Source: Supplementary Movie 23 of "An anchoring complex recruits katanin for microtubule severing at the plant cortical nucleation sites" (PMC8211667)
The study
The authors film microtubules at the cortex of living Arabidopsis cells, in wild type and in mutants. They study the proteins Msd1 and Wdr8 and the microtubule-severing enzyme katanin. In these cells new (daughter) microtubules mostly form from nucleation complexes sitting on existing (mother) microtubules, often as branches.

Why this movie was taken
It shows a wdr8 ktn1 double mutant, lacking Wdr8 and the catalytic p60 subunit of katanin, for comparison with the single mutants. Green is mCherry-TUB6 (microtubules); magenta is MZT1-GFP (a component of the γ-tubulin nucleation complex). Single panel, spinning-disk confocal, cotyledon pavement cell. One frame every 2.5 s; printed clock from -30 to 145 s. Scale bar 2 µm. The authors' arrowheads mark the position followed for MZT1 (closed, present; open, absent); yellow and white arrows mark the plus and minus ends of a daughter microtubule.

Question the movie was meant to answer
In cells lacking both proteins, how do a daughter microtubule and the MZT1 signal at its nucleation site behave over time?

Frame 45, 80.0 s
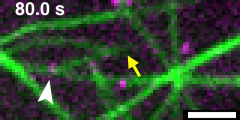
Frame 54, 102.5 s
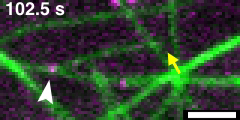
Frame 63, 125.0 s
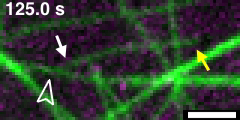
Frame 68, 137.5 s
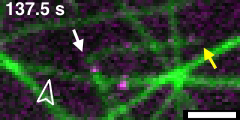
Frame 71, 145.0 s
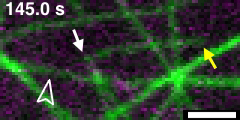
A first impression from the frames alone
The older complex may have nucleated a second time after losing its first microtubule. Seen: after the brighter tubulin left (about 25-57 s) the stretch beside the older MZT1 spot is faint. It regains tubulin later, clearly by about 105-130 s, again starting close to the same spot, and the strand beyond the junction is brightest near 125-130 s. That signal is then lost inward and reaches the spot at about 142.5 s. Inference: one docked complex fired again, its new plus end grew through the junction and then shrank all the way back. Reuse of a complex would be a consequence of retaining it on the mother without severing. Alternative: an unrelated microtubule grew along the strand and ended near the spot.

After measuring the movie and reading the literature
No second firing: separate microtubules overlapped on one strand
In the single event filmed, the apparent second microtubule from an old nucleation site is not seen to start there; tubulin grew in from the opposite direction, and the filament already beside the site most likely just shrank back.

This rests on one complex in one movie, and two things could not be tested: single microtubules on the strand are not resolved, and the saturated junction hides whether one end passed through it.

The first reader suggested that an older nucleation complex in a wdr8 ktn1 cell lost its first microtubule and then nucleated another. The changes in brightness are partly real, but the second nucleation is not seen.

A bright filament extends past the spot on both sides. From about 12 s its left end retreats rightward, passing the spot at 20 s and leaving the view at about 66 s. It continued left of the spot, so it was not simply the spot's own daughter. A dim filament, probably the mother, persists. Right of the spot there is extra tubulin from the first frames, and a step stays at the spot afterwards. A daughter already attached there is the simplest inference.

The stretch beside the spot then does not refill. Its index is 108, 107 and 115 in three successive windows, against a step of 61 when the bright filament left. The small late rise is matched just left of the spot, though not further left. No outward front appears, and the same search recovered injected fronts of 20 units or more in 21 of 21 trials. The brightening beyond the junction enters from the far right, at x=238 by 97.5 s and x=198 by 122.5 s, moving at about 3.9 um/min toward the spot. The first reader named this as refuting evidence.

Extra signal is then lost right to left at about 12.5 um/min (129-136 s), and the stretch beside the spot falls at 142.5-145 s. This fits a daughter's plus end shrinking back, but the last fall covers two frames and its direction is unresolved; step fits even gave a non-significant opposite slope. I put this part at about 75%, and the absence of a demonstrated second nucleation at about 95%.

Neither of two judged complexes in other movies refired. In ktn1 Movie 22 the daughter was rescued partway, as Supplementary Fig. 6b also plots. In wild-type Movie 12 the daughter shrank fully and MZT1 left within about two frames. Movie 21 was not properly tested.

The paper draws and counts complete shrinkage (Fig. 2e,f). Fig. 4b shows this movie but follows another daughter. A review describes recycling of complexes after release, not refiring in place. Nothing new remains: this is ordinary microtubule dynamics on a bundled strand.

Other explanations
A. The same complex fired a second time (about 3%). For: MZT1 persists; small late rise. Against: no outward front although fronts of 20 units or more were recovered 21 of 21 times; refill comes from the right; the rise is matched just left of the spot.
B. The residual filament beside the spot is not a daughter of this complex but another microtubule ending there, or the 129-136 s loss belongs to the leftward newcomer and is unrelated to the later loss beside the spot (about 20%). For: the junction hides continuity and the final loss has no resolved direction. Against: the step sits at the MZT1 spot for 100 s, and the two losses follow each other at a plausible speed.
C. Pure artefact (about 2%). Against: ordered fronts, negligible drift, masked overlays. Focus or brightness change may explain the small late rise.

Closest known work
PMC8211667 (source; opened, passages and figures): a complex is lost either by daughter release or by complete plus-end shrinkage. Same: a daughter shrinking to its MZT1 spot. Differs: this spot is unmarked, and MZT1 is still present at the last frame, which is too early to see whether it leaves. 
PMC10095862 (katanin review; opened, passages): complexes stay attached without katanin; severing recycles used complexes to the cytoplasm for another round. Differs: recycling after release, not refiring in place.
Left as new: nothing. PMC3212562 and PMC7338055 appeared in searches but were not opened. Nakamura et al. 2010 was seen only as cited. Five searches showed no title or abstract opening reporting in-place refiring by a plant cortical complex; since this movie does not show it, that gap adds no novelty.

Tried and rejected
Outward front beside the spot: none, with injected fronts recovered. Refilling left of the spot: two weak isolated columns and a ~7-unit rise matching the right side. Gap in MZT1: none in 71 frames, although a swap within one 2.5 s interval cannot be excluded. Loss of the whole mother: dropped, because a dim filament persists. Direction of the final loss beside the spot: could not be established. Correction to my first report: in Movie 12 MZT1 outlasts the daughter by about one frame rather than vanishing with it.

